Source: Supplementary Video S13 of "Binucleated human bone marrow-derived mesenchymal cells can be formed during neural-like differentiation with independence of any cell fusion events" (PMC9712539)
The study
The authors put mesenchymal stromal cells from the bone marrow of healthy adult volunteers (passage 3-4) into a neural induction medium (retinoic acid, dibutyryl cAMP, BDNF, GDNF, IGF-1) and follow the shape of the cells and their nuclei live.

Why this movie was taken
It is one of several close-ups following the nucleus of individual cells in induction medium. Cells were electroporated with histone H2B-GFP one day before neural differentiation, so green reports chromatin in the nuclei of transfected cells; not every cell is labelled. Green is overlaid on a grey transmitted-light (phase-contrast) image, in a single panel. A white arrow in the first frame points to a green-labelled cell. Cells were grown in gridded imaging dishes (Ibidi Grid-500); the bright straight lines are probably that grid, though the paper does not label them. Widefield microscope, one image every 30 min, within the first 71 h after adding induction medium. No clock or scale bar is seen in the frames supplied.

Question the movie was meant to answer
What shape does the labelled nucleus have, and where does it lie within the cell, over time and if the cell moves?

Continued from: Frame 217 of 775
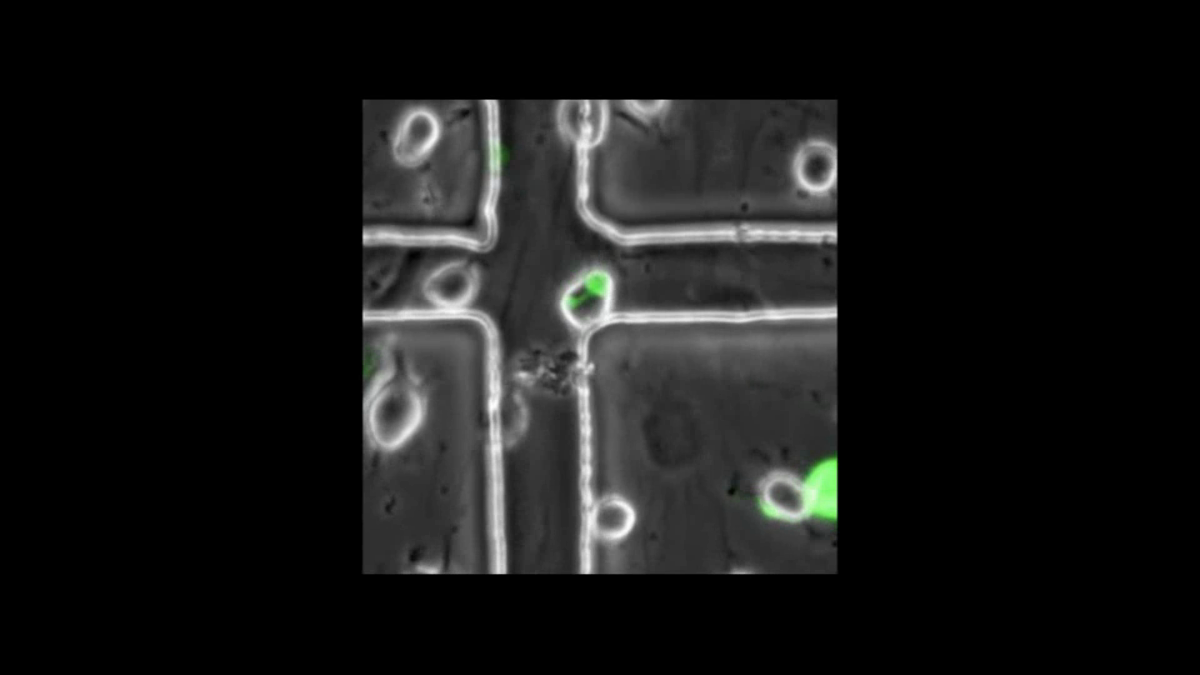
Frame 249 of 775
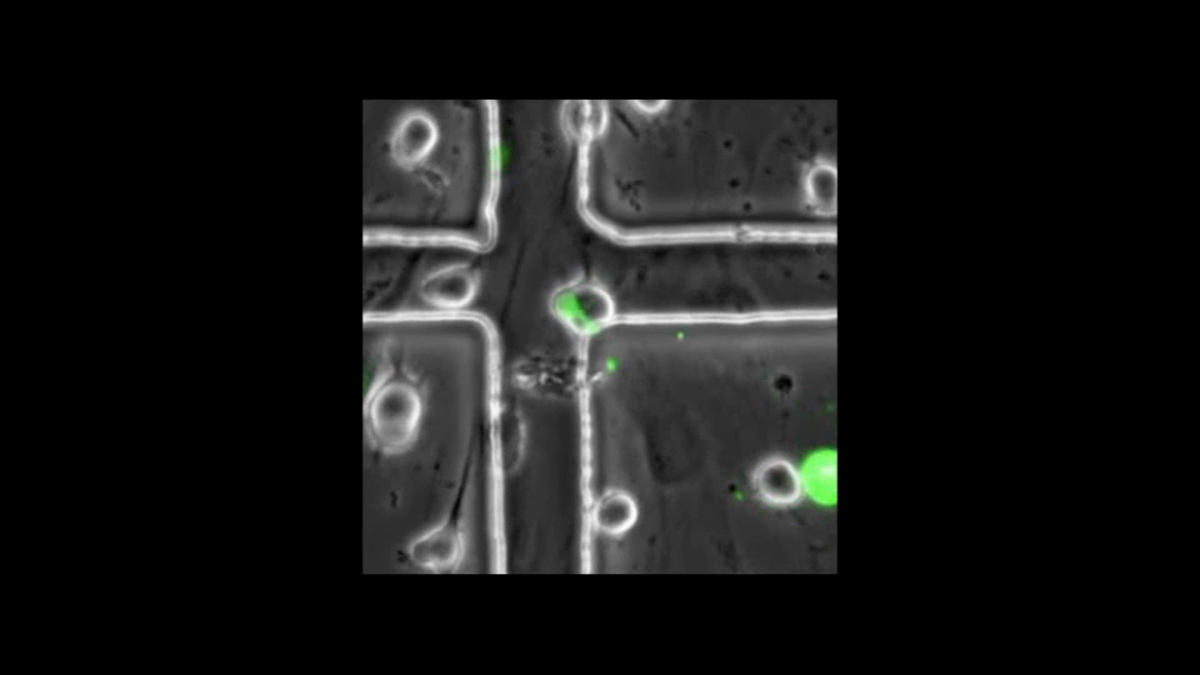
The arrowed cell's nucleus goes back the other way, anticlockwise, over roughly two hours. The main chromatin lobe passes from the upper right pole over the top to the left, and the cell's long axis swings with it. A fibre reappears above the cell and holds its place while the lobe moves from beneath it to the left, so at least this later part is probably nuclear travel inside a tethered cell rather than rotation of the whole cell. The nucleus also deforms: its inward bar first merges with the lobe into a wedge, then the chromatin stretches into a curved band along the lower left border. It stays off-centre and apparently continuous. Reversing direction without leaving the corner shows that this movement is not directed migration.

The filled neighbour withdraws the cytoplasm curved around the unlabelled cell, which briefly lengthens and re-rounds. Its margin breaks into beads, then its body becomes a smooth sphere. Scattered GFP specks are probably shed fragments, left by retraction or cell damage.

The lane cell rounds and tapers again, so my suggested repolarisation is reversible, not sustained. A cell entering at lower left trails a long, thin process upward.

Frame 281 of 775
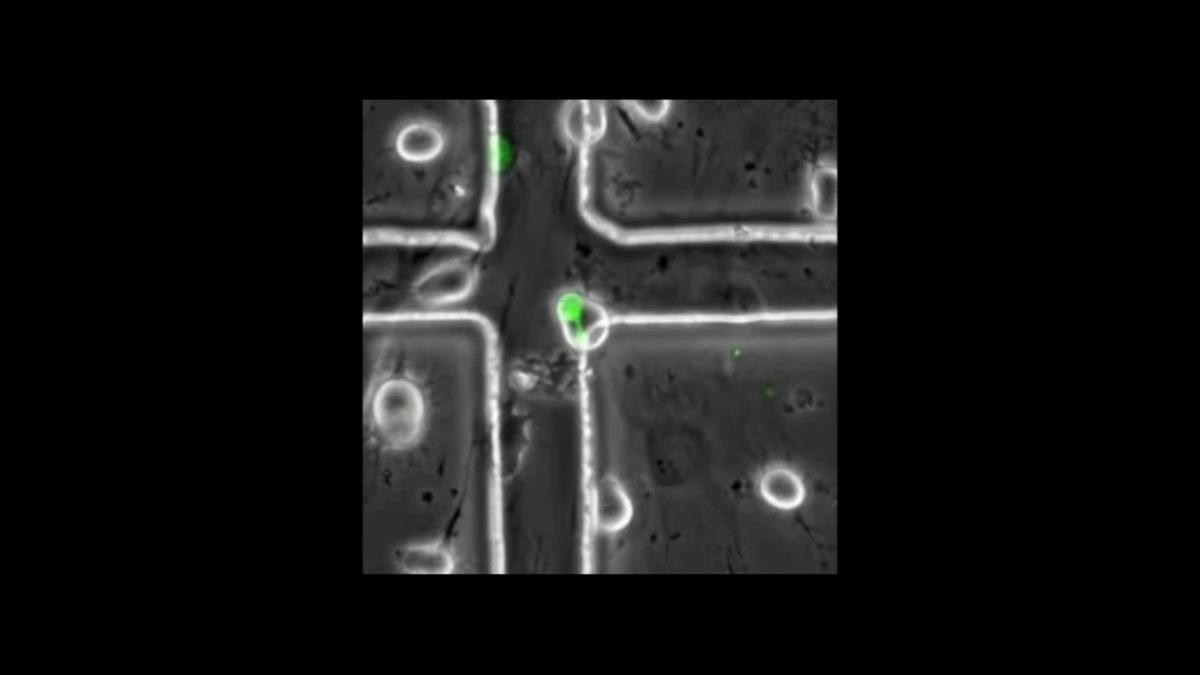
The arrowed cell's nucleus reverses again and ends with most of its chromatin pushed into a protruding knob. Over roughly two hours, the main lobe first continues anticlockwise to the lower left as the cell rounds and the chromatin gathers into a cap along its lower border. The lobe then swings back to the upper left while the body settles across the grid corner, leaving a thin chromatin tail running to the opposite pole. The fibre above the cell stays attached throughout, so the nucleus probably moves within the cell, with at most a little turning of the body. The new bulge suggests that cortical contraction squeezes the nucleus into a pocket, or that the nucleus pushes the surface out. It remains off-centre and apparently continuous, whereas the second labelled nucleus, beside its grid line, stays smooth.

The filled neighbour vanishes within one acquisition interval, leaving GFP specks that soon fade. It probably lost its last adhesions and floated away, though lysis is possible. The unlabelled cell it touched remains, rounded and tethered by a fine fibre.

The lane cell lengthens once more, and the cell beside the lower grid line becomes a teardrop, so rounded cells still change shape actively.

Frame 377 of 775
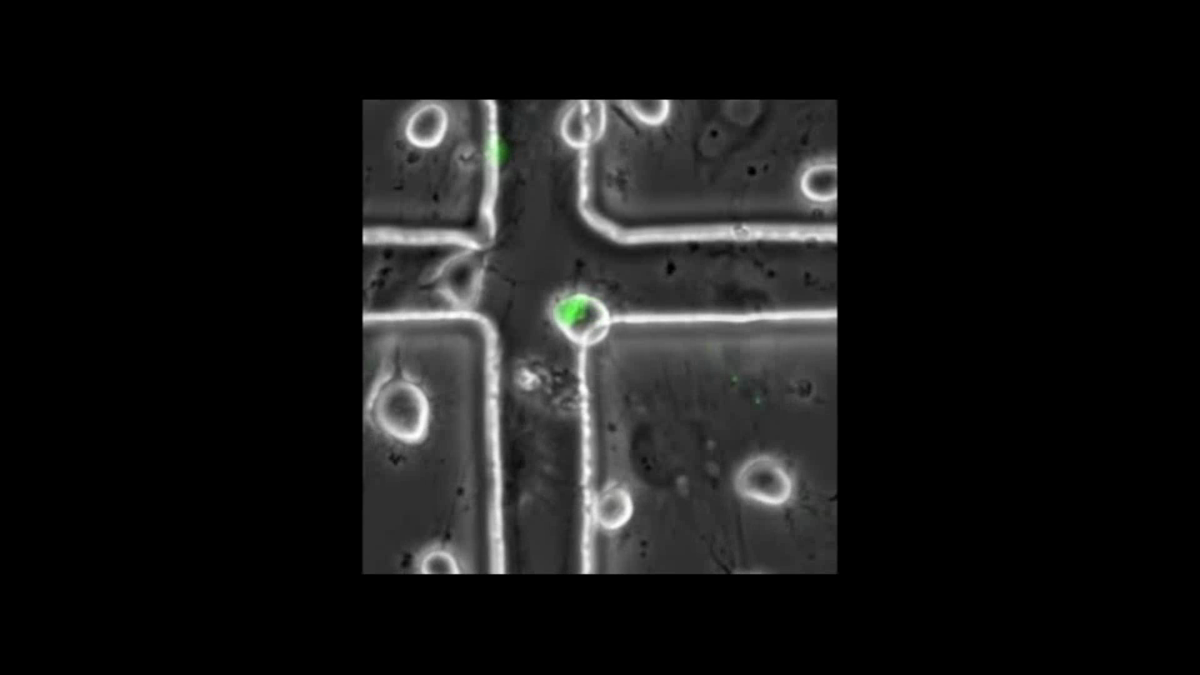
The arrowed cell stays attached at the grid corner and repeatedly moves and reshapes its nucleus. Over roughly six hours its free pole swings between left and top, carrying the main chromatin lobe. The tail thickens into a second, smaller lobe that lies below, then to the right of, the main one; both finally regather into a broad mass at the upper left. Rocking about the corner could explain a shared swing, but a fibre and residue keep their place above the cell, and the changing lobe spacing and waist require nuclear deformation, probably by cortical contraction and cytoplasmic flow. The nucleus stays off-centre without the cell migrating, and regathering again argues against division.

The lane cell keeps a spread shape through the last two hours: it flattens, anchors a second corner on the lower grid line and becomes triangular with tapered points, probably through actin protrusion and new adhesions. This multipolar shape does not prove neural fate.

The weakly labelled cell, now a sphere tethered by a stalk, repeatedly extends and withdraws a smooth bulge. Pressure could drive it like a bleb, or its nucleus could push it out, as reported in this cell type (PMC10848534); its H2B-GFP is too faint to tell. The second labelled nucleus stays smooth.

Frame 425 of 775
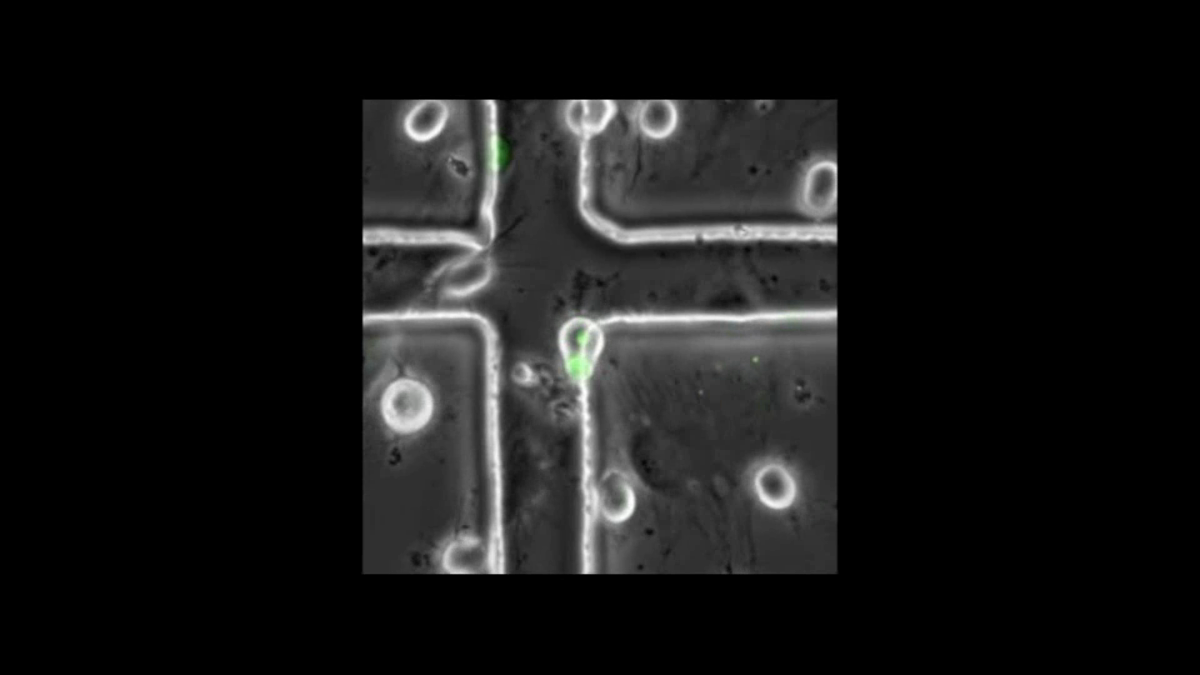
The arrowed cell's nucleus swings from the upper left to the lower pole, and the cell then shifts a short way down the grid line. Over roughly three hours, its chromatin first stays a broad mass, then separates into a large lobe and a smaller one as their axis turns anticlockwise. The cell ends pear-shaped, with the large lobe filling the narrow lower end and a thin strand leading to the small lobe in the wider body. The cell stays hooked over the grid corner during the swing, so nuclear travel inside it probably contributes as well as pivoting, and the narrowing strand requires deformation, probably from cortical squeezing. The nucleus leads this small displacement; whether it is pushed or pulled is unclear. Dark fibres and residue above the cell probably mark old attachments that it is drawing away from.

The lane cell loses its lower anchor, rounds, then stretches obliquely from its remaining upper attachment, so its triangular shape was also reversible.

The weakly labelled, tethered cell pushes out one blunt bulge, then withdraws it and stays spherical and brighter in phase, suggesting a thicker, less adherent cell; early damage is possible. The second labelled nucleus remains smooth.

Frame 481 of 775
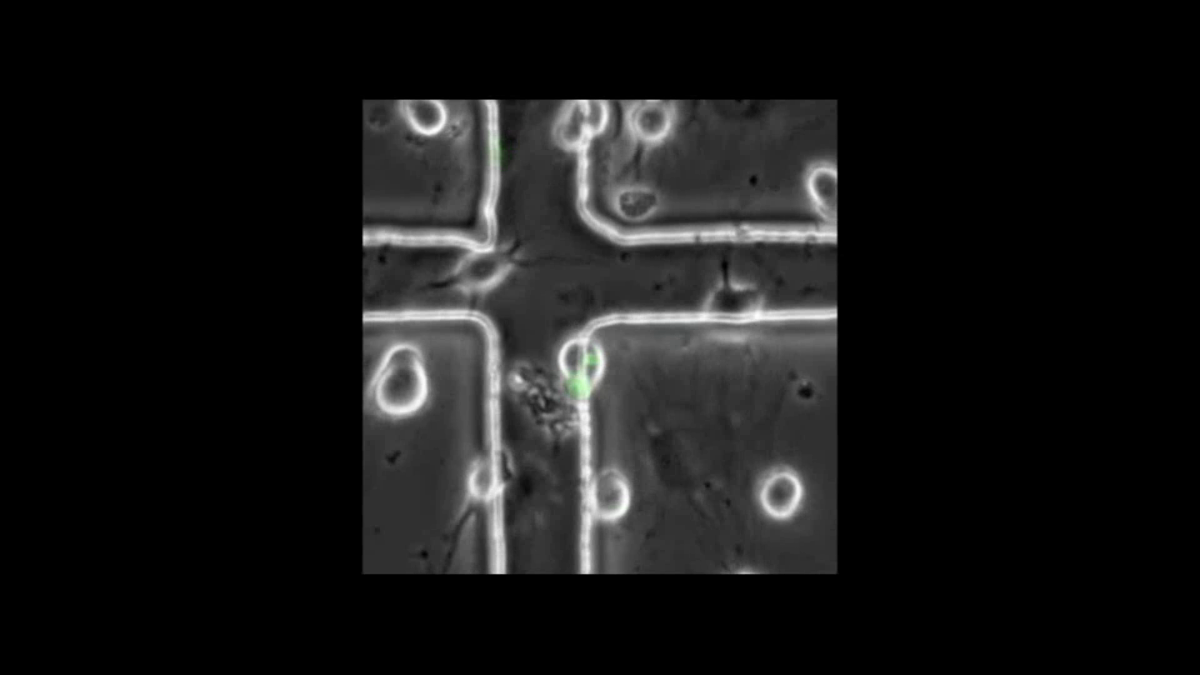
The arrowed cell holds its polarised nuclear arrangement while creeping farther down the grid line, drawing out the fibres above it. Over roughly 3.5 hours, the large chromatin lobe stays in the lower, leading pole, while the small lobe moves from the middle of the wider body to its right side, mostly early on. A joining strand is no longer clearly resolved, partly because the bright grid line now runs between the lobes, so continuity is inferred; cortical squeezing probably maintains the constriction, but nuclear fragmentation cannot be excluded. In this cell type, lobes joined by nucleoplasm can lie in different planes (PMC10848534), which would also hide a bridge.

The lane cell advances past its corner and becomes a small spindle with thin, partly branched processes at both ends, one long and fine, probably combining new protrusion with forward pull on the body. A flat cell farther along the lane contracts onto its grid line, keeping a thin process that goes from forked to single, so contraction alone can yield a neuron-like outline.

The lower-left cell climbs its grid line late and quickly, trailing a process and pushing a bulge over the line. The tethered sphere becomes pear-shaped with a fresh bulge, weakening my suggestion of damage.

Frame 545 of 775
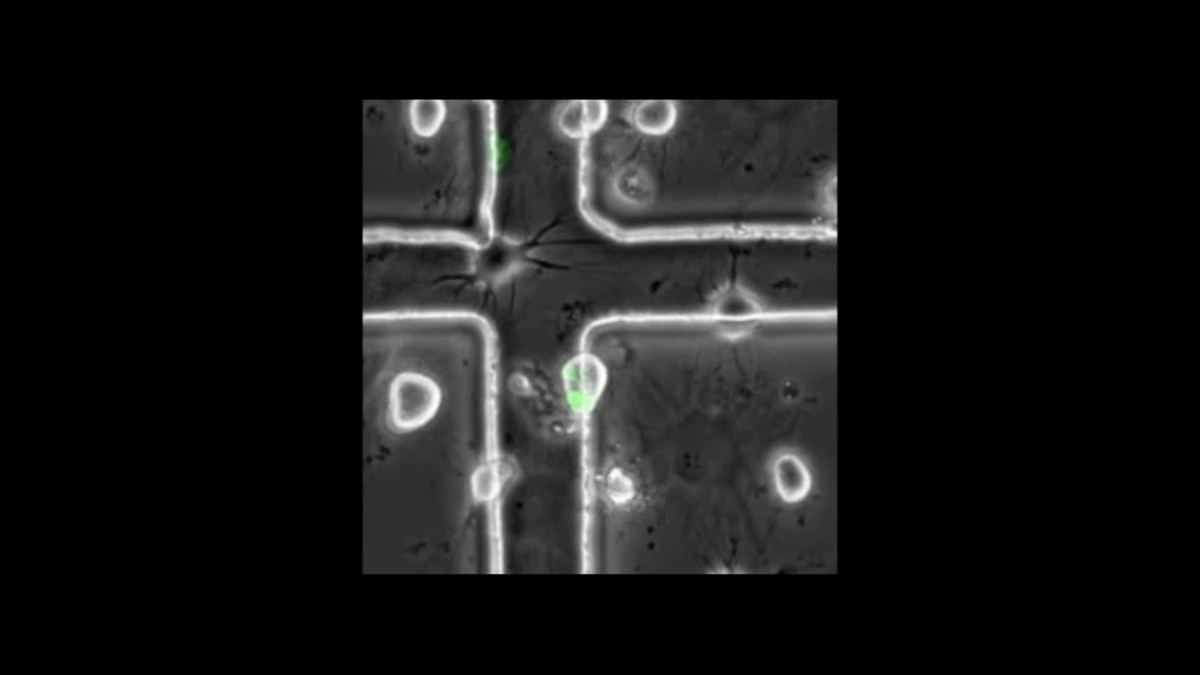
The arrowed cell keeps its large chromatin lobe in the lower pole while the smaller lobe changes sides. Over roughly four hours the cell creeps down its grid line, slips back, then descends again, so the large lobe leads on the way down and trails during the slip. During the upward slip the small lobe crosses from the right to the left of the wider body, while the large lobe barely leaves its pole. Rigid turning in the plane cannot explain that; rolling about the long axis or cytoplasmic flow probably does. No connecting strand is consistently resolved, so fragmentation remains possible.

The lane cell now re-spreads: its haloed spindle darkens, and two process-bearing ends become a compact body with many thin, partly branched processes. Their gradual extension favours actin-driven outgrowth over retraction alone, though neural identity remains unproven.

The rounded cell beside the lower grid line, which briefly shows faint GFP specks, late and abruptly collapses into a bright, irregular remnant surrounded by granules, probably dying. The lower-left cell repeatedly pushes and withdraws a bulge across its line. The second labelled nucleus looks clearer but remains smooth.

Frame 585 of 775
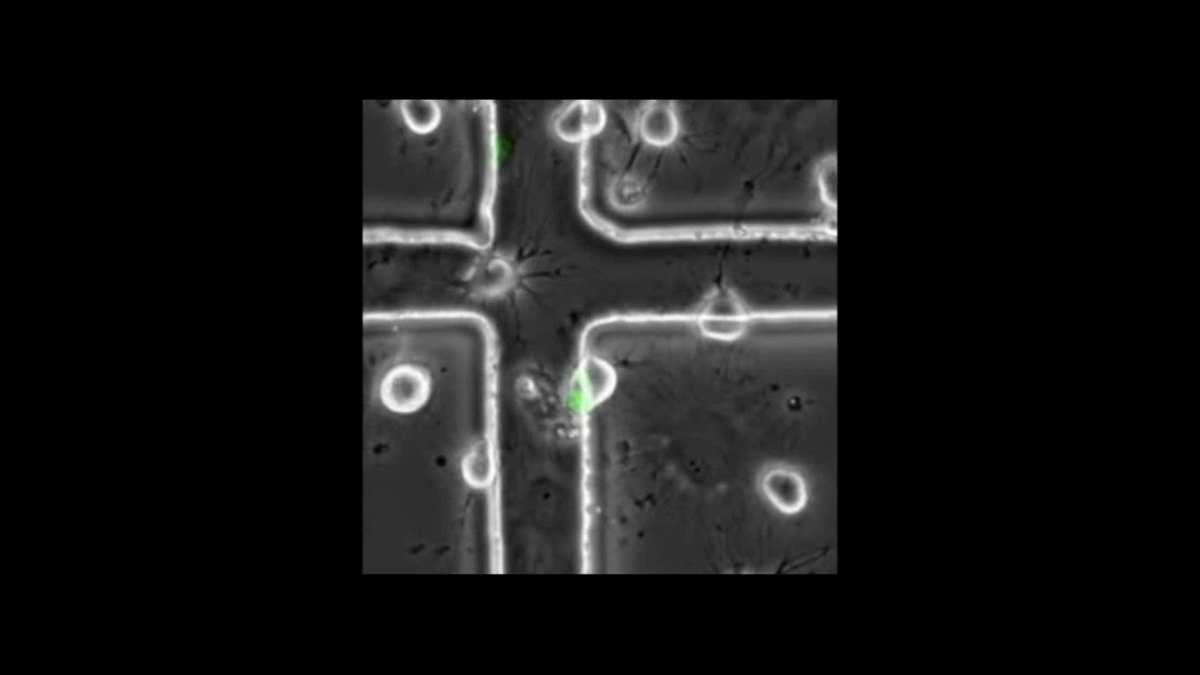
The arrowed cell shifts its body sideways while its chromatin stays behind. For most of roughly 2.5 hours, the large lobe fills the lower pole and the smaller one sits on the left of the wider body. Late on, the body bulges to the right over the grid line and the lobes run together into one tapering patch along the left border. This rejoining, though softened by focus, makes the fragmentation I left open less likely. Cytoplasm probably flows into the bulge, leaving the nucleus off-centre at the opposite side, although rolling could overlap the lobes.

The lane cell loses its spread form about midway: its dark centre becomes a raised, haloed body and its many processes shorten without disappearing, so the outgrowth I described was also reversible. The cell along the right grid line rounds, then tapers again, keeping its upper process.

The lower-left cell withdraws its bulge across the line. The collapsed remnant shrinks and vanishes, supporting death followed by detachment or breakup.

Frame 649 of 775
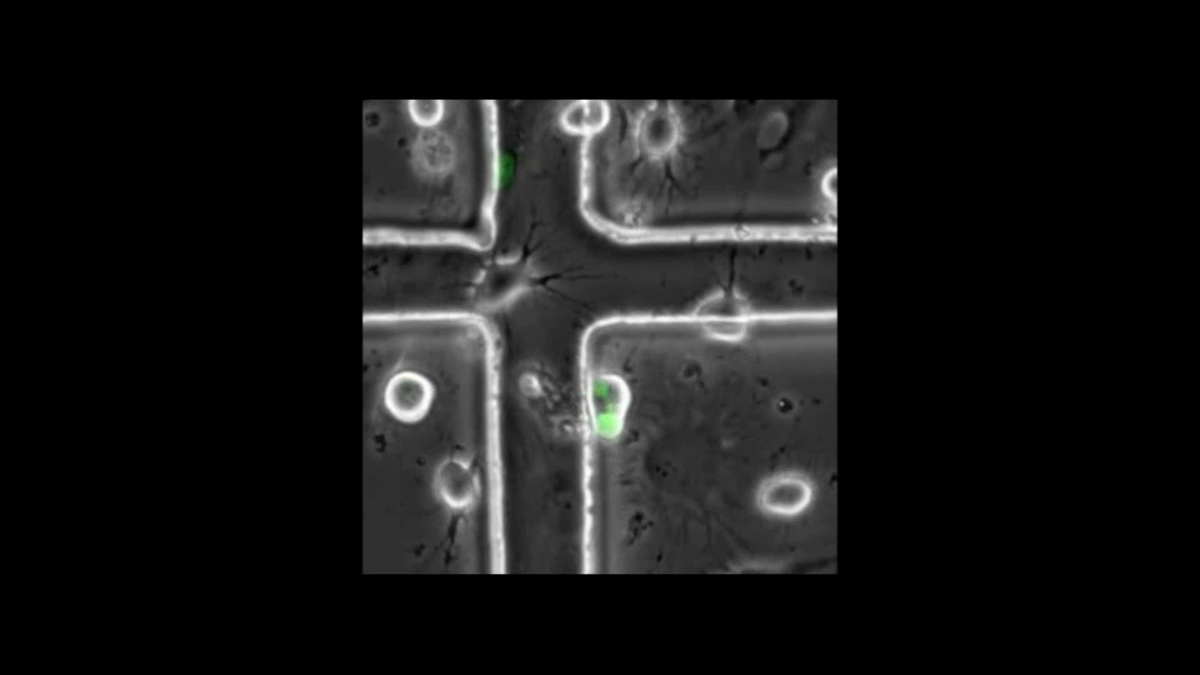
The arrowed cell carries its nucleus across the grid line, with the cytoplasm leading this time. Over roughly four hours, the bulge already beyond the line stays put while the chromatin-bearing side first rides slightly up the line. Later that side follows, until the whole pear-shaped cell lies beyond it. The chromatin re-separates early into a large lobe at the lower pole and a smaller one in the wider body; the smaller lobe crosses first and the large lobe follows about half an hour later, so here the large lobe trails. Cortical contraction probably squeezes the nucleus across after the body. A small patch near the large lobe finally hints at a bridge, but continuity is unproven.

The lane cell abruptly re-spreads about midway, flattening into a concave-edged body with anchored corners; its right-hand process then lengthens and branches, favouring adhesion-supported outgrowth. The top-right cell also loses much of its halo and extends branched processes, so several rounded cells can still re-spread.

The second labelled nucleus advances along its line, still smooth. Granular bodies, one with GFP specks, come and go, probably drifting dead or detached cells.

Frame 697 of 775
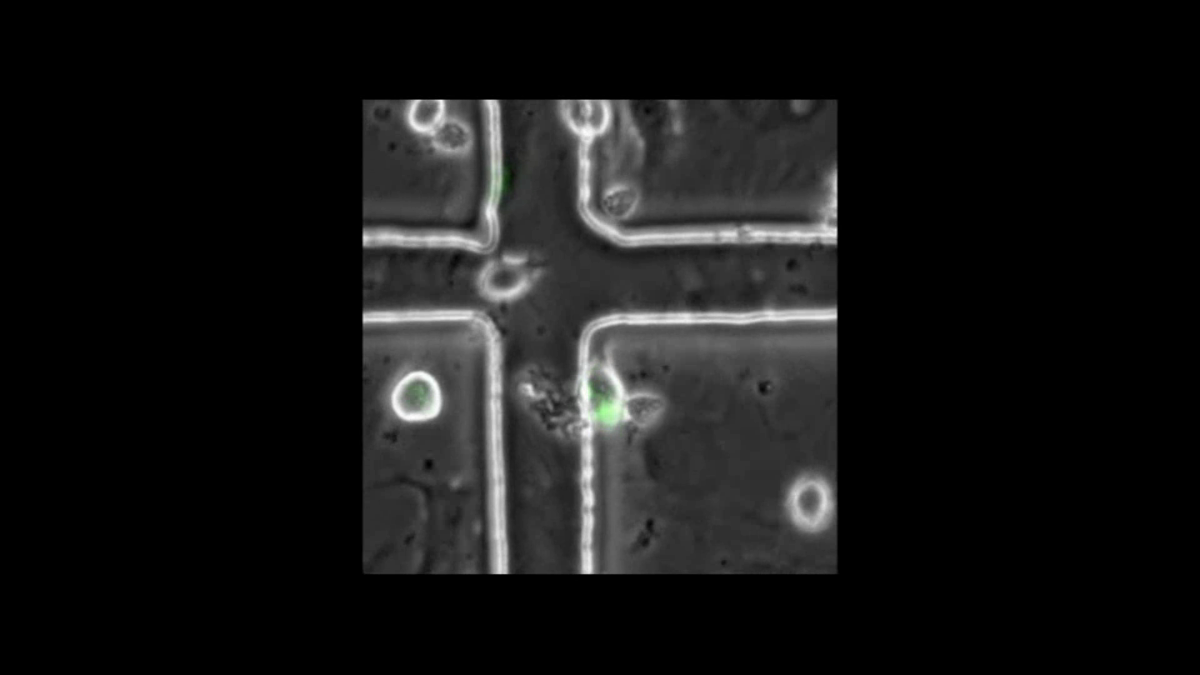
The arrowed cell stays put while its body lengthens and its chromatin remains polarised. Over roughly three hours, the large lobe holds the lower pole and the smaller one stays on the upper left. Late on, the upper end draws out into a taper and the smaller lobe thins along the left border, probably as cortical tension reshapes the body around an off-centre nucleus. Blur in the last frame leaves the bridge between lobes unresolved. Early on, an unlabelled granular body appears at the cell's right flank and remains; it is more likely a captured dying cell or fragment than an outgrowth.

Two other cells re-spread gradually. The cell straddling the right grid line and the lower-left cell lose their halos, becoming dark, concave-edged and multipolar, then so flat that they almost disappear, which fits new adhesions and actin protrusion. The lane cell goes the other way, withdrawing its branched process and becoming a small haloed oval, so neighbours in the same medium are not synchronised. The top-right cell loses its branched form midway; whether it flattened or detached is unclear. The second labelled nucleus stays smooth.

